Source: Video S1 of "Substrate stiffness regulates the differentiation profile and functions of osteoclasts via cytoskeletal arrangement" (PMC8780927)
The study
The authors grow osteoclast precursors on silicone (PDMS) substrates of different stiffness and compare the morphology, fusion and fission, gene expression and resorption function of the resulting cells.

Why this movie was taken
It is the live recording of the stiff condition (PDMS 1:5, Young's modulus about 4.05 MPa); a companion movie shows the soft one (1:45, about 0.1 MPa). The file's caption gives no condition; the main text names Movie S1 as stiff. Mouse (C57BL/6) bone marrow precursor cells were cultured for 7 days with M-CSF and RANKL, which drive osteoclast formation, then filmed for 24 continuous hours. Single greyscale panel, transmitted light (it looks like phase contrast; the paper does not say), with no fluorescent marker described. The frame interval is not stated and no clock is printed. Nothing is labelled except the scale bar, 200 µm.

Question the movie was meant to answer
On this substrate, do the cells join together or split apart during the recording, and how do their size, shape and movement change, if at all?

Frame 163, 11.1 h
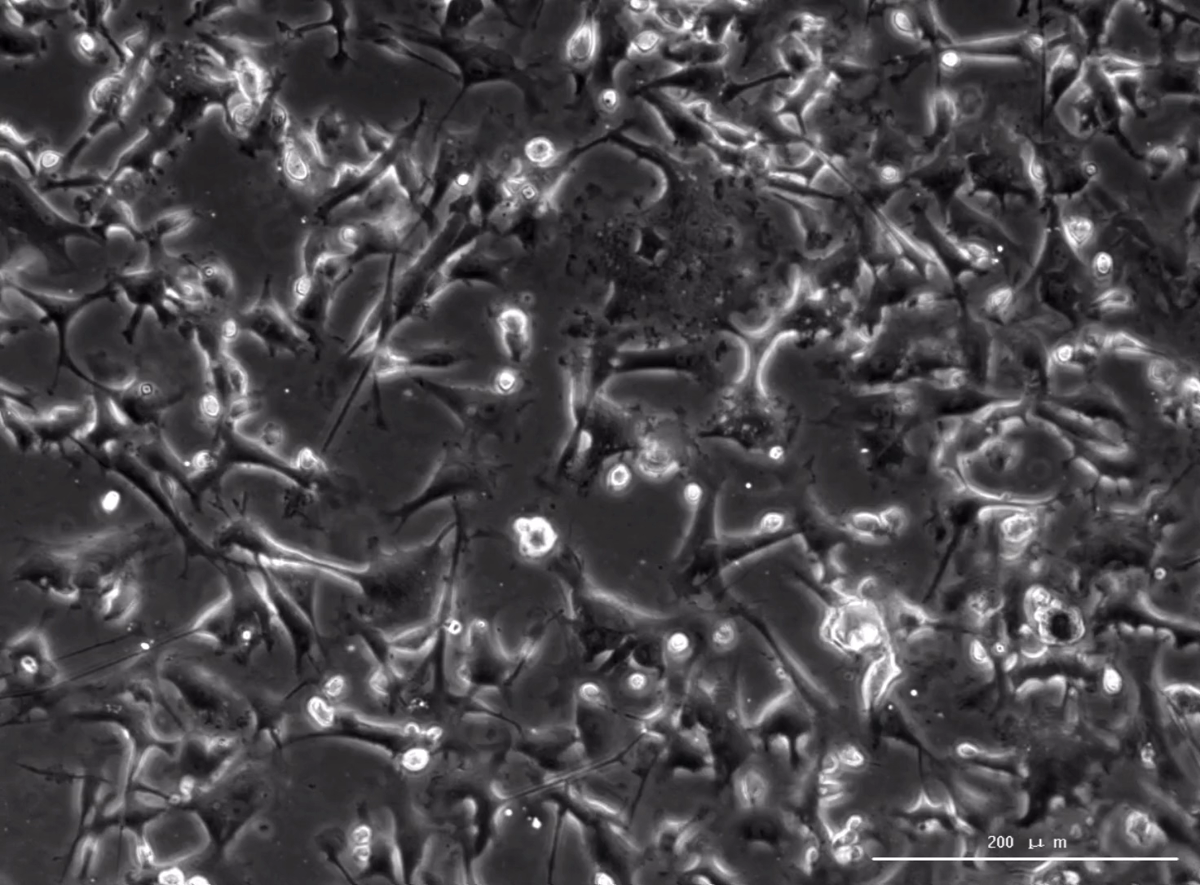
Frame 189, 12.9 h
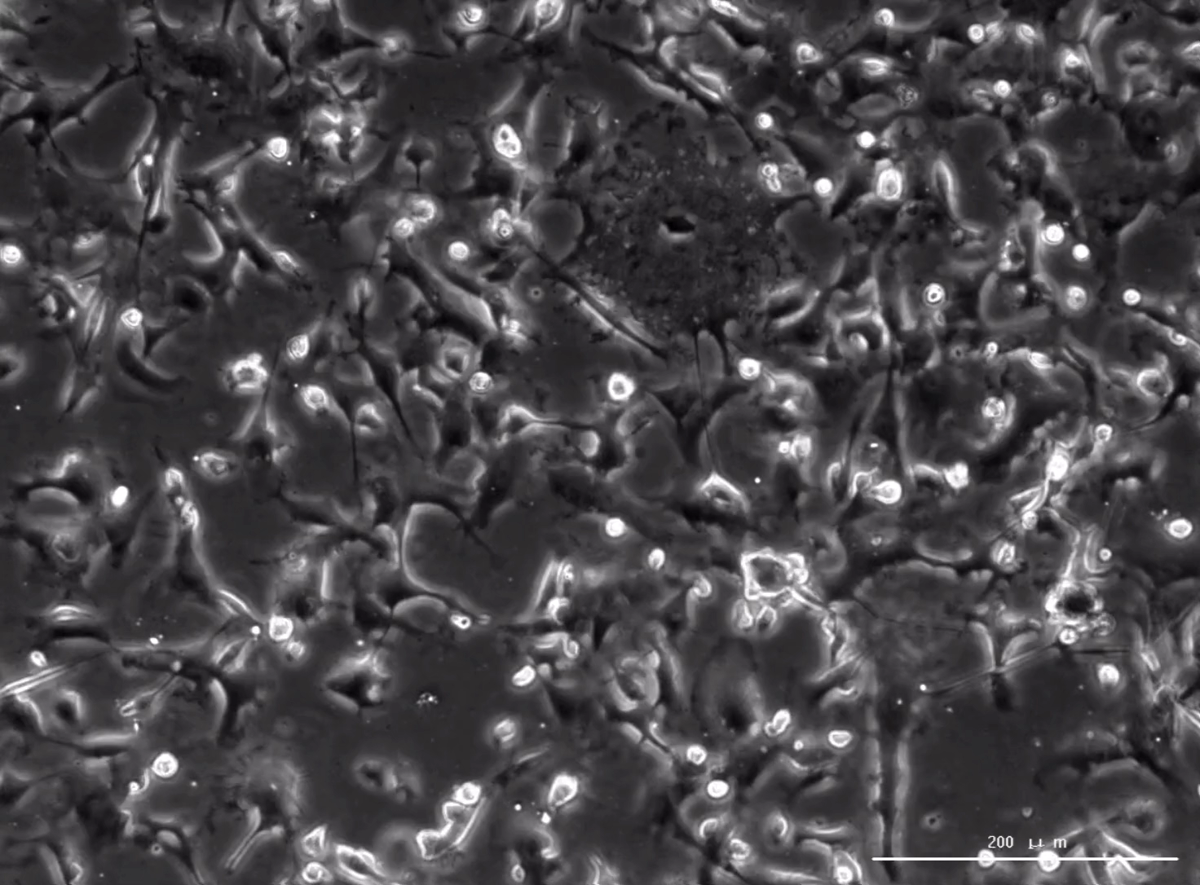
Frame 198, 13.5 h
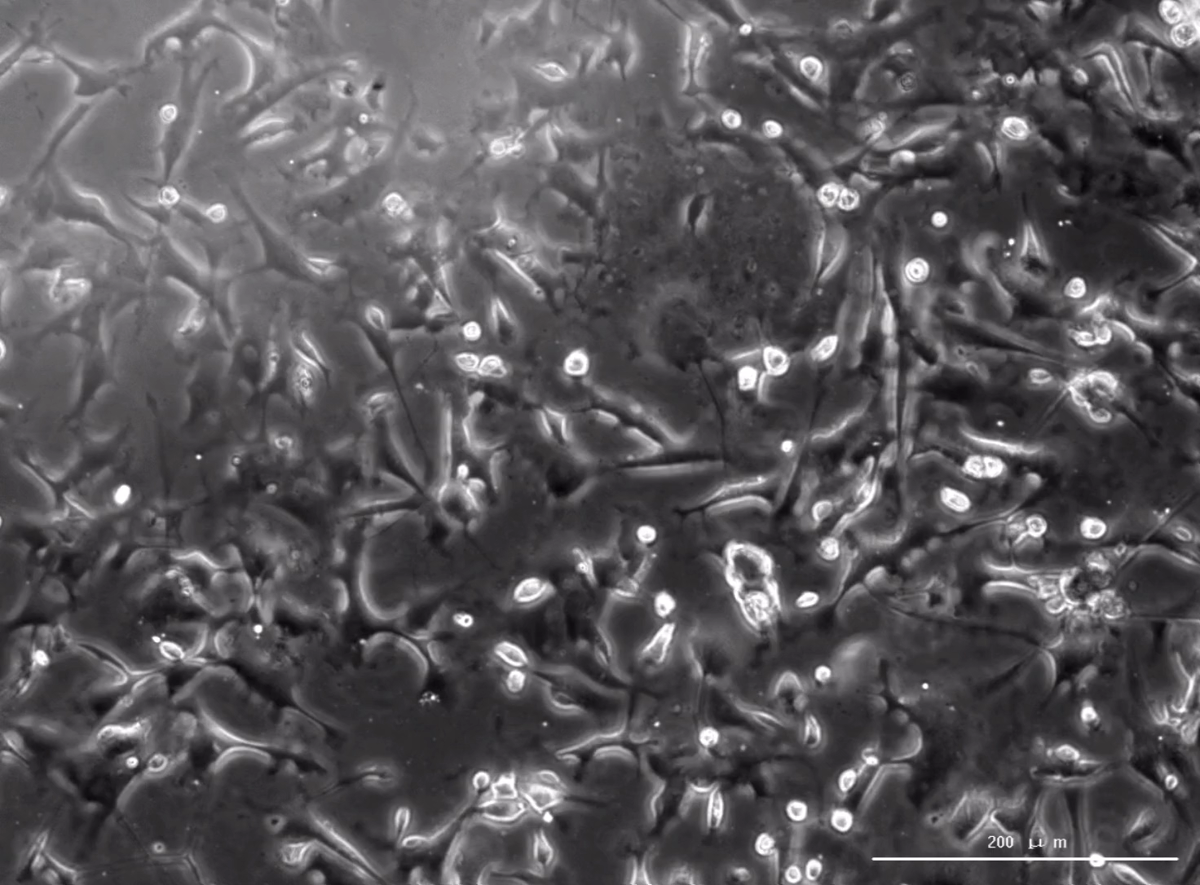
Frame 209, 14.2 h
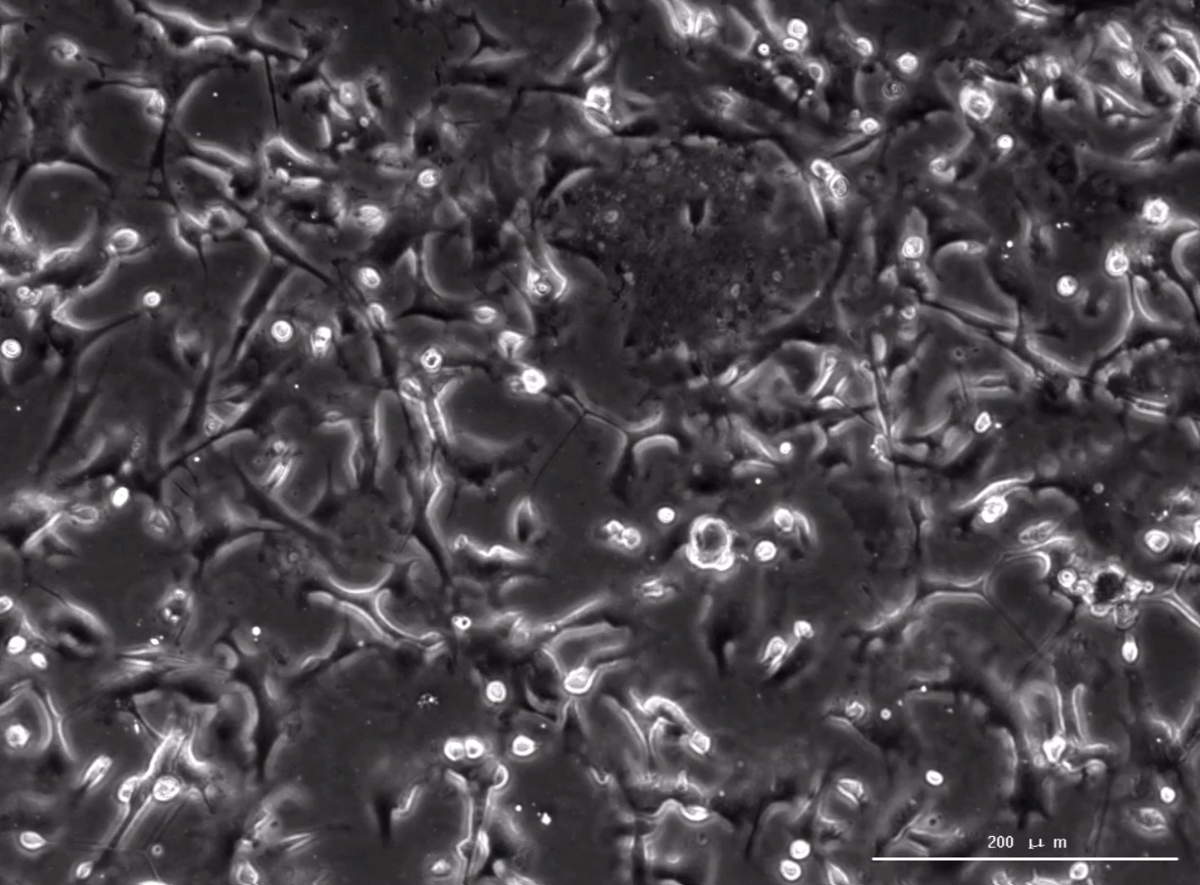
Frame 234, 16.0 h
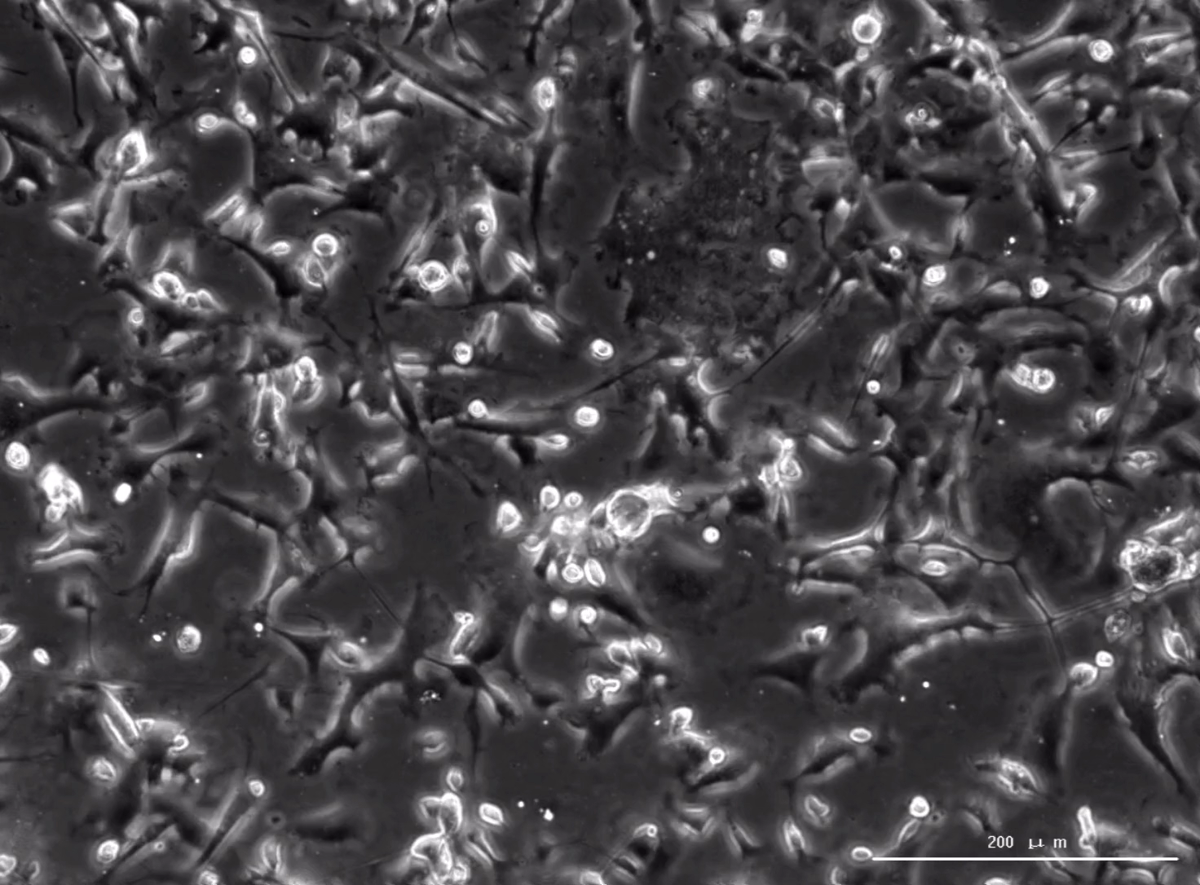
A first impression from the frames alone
A small central gap persists in the giant for over 3 h while its outer margin is rebuilt. Frames: a sharp-edged pale and dark gap sits near the middle of the granular sheet from about 10.9 h to 14.2 h, changing from compact to slit-like and turning while the margin goes from necked to disc to dome. It is lost later. Inference: it may be a through-hole making the cell a ring, a trapped or engulfed small cell, a large vacuole, or the seam of an incomplete fusion or re-fusion around an obstacle. A stable internal edge in a cell whose outer edge is so labile is unexplained.

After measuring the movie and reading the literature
The central "gap" is probably a small cell
What looked like a long-lived hole in one giant bone-eating cell is most likely a small, shape-changing cell sitting on or in it for about five hours, which then probably rounds up and disappears near the giant's edge.

Limits first: this is one object in one giant, with no dye, nuclear label or second focal plane, so hole versus cell cannot be settled. The soft movie offers no comparable giant in the frames viewed.

The feature is real and lasts longer than stated, but it is probably not a gap. The movie has about 72 distinct images 20 min apart. The feature is present in 16 of 16 from frame 138 to 214, about 5.3 h. Dark bodies also lie there at 109-128, but frame 133 breaks the chain.

An opening to the dish should look like bare dish. Bare substrate measures 45-47 and three clean bays 40-47; the core is 13-30 in 15 of 16 images, and in the sixteenth, with raised background, is still the darker. Moving outward, the median goes from 24 at the inner edge to 85 in the halo against 46 for the giant; the halo exceeds the giant in 16 of 16. The outline changes through square, star, triangle and slit, and the centre shifts about 7 µm per image after drift correction. These suit a small cell.

Some results go the other way. Automatically, 24 of 262 small smooth regions are equally dark and I did not inspect them all; only 93 of 193 dark bodies show the same outer step. Concave corners suit a hole under tension. I therefore keep a hole at about one in nine.

The ending is the best clue. At frame 219 the feature has gone and a bright ball with a tail lies 14.6 µm away. None of the 16 earlier images has a ball within 56 µm, and chance would give one within 15 µm about 8% of the time. That comparison was chosen after seeing the event, so it is support, not proof. The ball nears the right edge by 243 and is absent at 249. Death, detachment, uptake or fusion is untested, as is whether the cell was over, under or inside the giant. The first reader's option of a trapped or engulfed small cell is broadly supported; 'gap' and 'stable internal edge' are not.

The paper's Figures 2-6 were opened. Only Figure 2D comes from the recording, and it matches a later stretch; the passages read do not mention this. Cells sitting on a partner before fusion are a named class, 5.2% of fusions, in human cultures; cells over bridges and engulfment are also described. What is left is one five-hour stay without visible fusion. Low interest.

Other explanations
Through-hole (ring-shaped giant): about 0.11. For: concave corners, central place; 24 of 262 small smooth regions are also below 30, not all shown to be cells. Against: dark core with halo outside, 16 of 16; the three bays measured are mid-grey; a ball replaces it.

Fusion seam or refusion round an obstacle: 0.03. For: giant necked and rebuilt. Against: compact closed object, no line to the margin.

Overlying debris: 0.03. For: bright particles ride the sheet. Against: shape changes every image.

Large vacuole: 0.02. Against: angular, tailed, phase-dark.

Splice or compression artefact: below 0.01; 16 distinct images.

Engulfed living cell: inside the best explanation, not separable.

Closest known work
Nearest: PMC6221100 (opened), human osteoclast time-lapse: a partner that crawls or sits on top before fusing is a named class, 5.2% of fusions. Same: small cell on its partner. Left as new: only a stay of about 5 h, probably ending in rounding without visible fusion, n = 1.

PMC3349023 (opened), mouse marrow: mononuclear cell migrating over an osteoclast bridge before it broke. Differs: bridge, not sheet centre.

PMC7554939 (opened), review: cells collide and detach; multinucleated cells engulf a mononucleated cell. Supports the engulfment sub-case.

Not opened, search abstracts only: PMC12540120, PMC8325834.

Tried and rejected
Spot-voting registration agreed broadly but includes moving cells, so the debris mark was used. Following a bright dot at the left failed. Of six hand-picked bay points two hit cells or halos (80, 87) and one was noisy (47, SD 11). Automatic controls are impure: smooth regions include cell interiors, and dark bodies include crowded cells. Rough-threshold areas (20-145 µm²) and orientation were too threshold-dependent to support a rate. A search for holes through osteoclasts found nothing relevant.

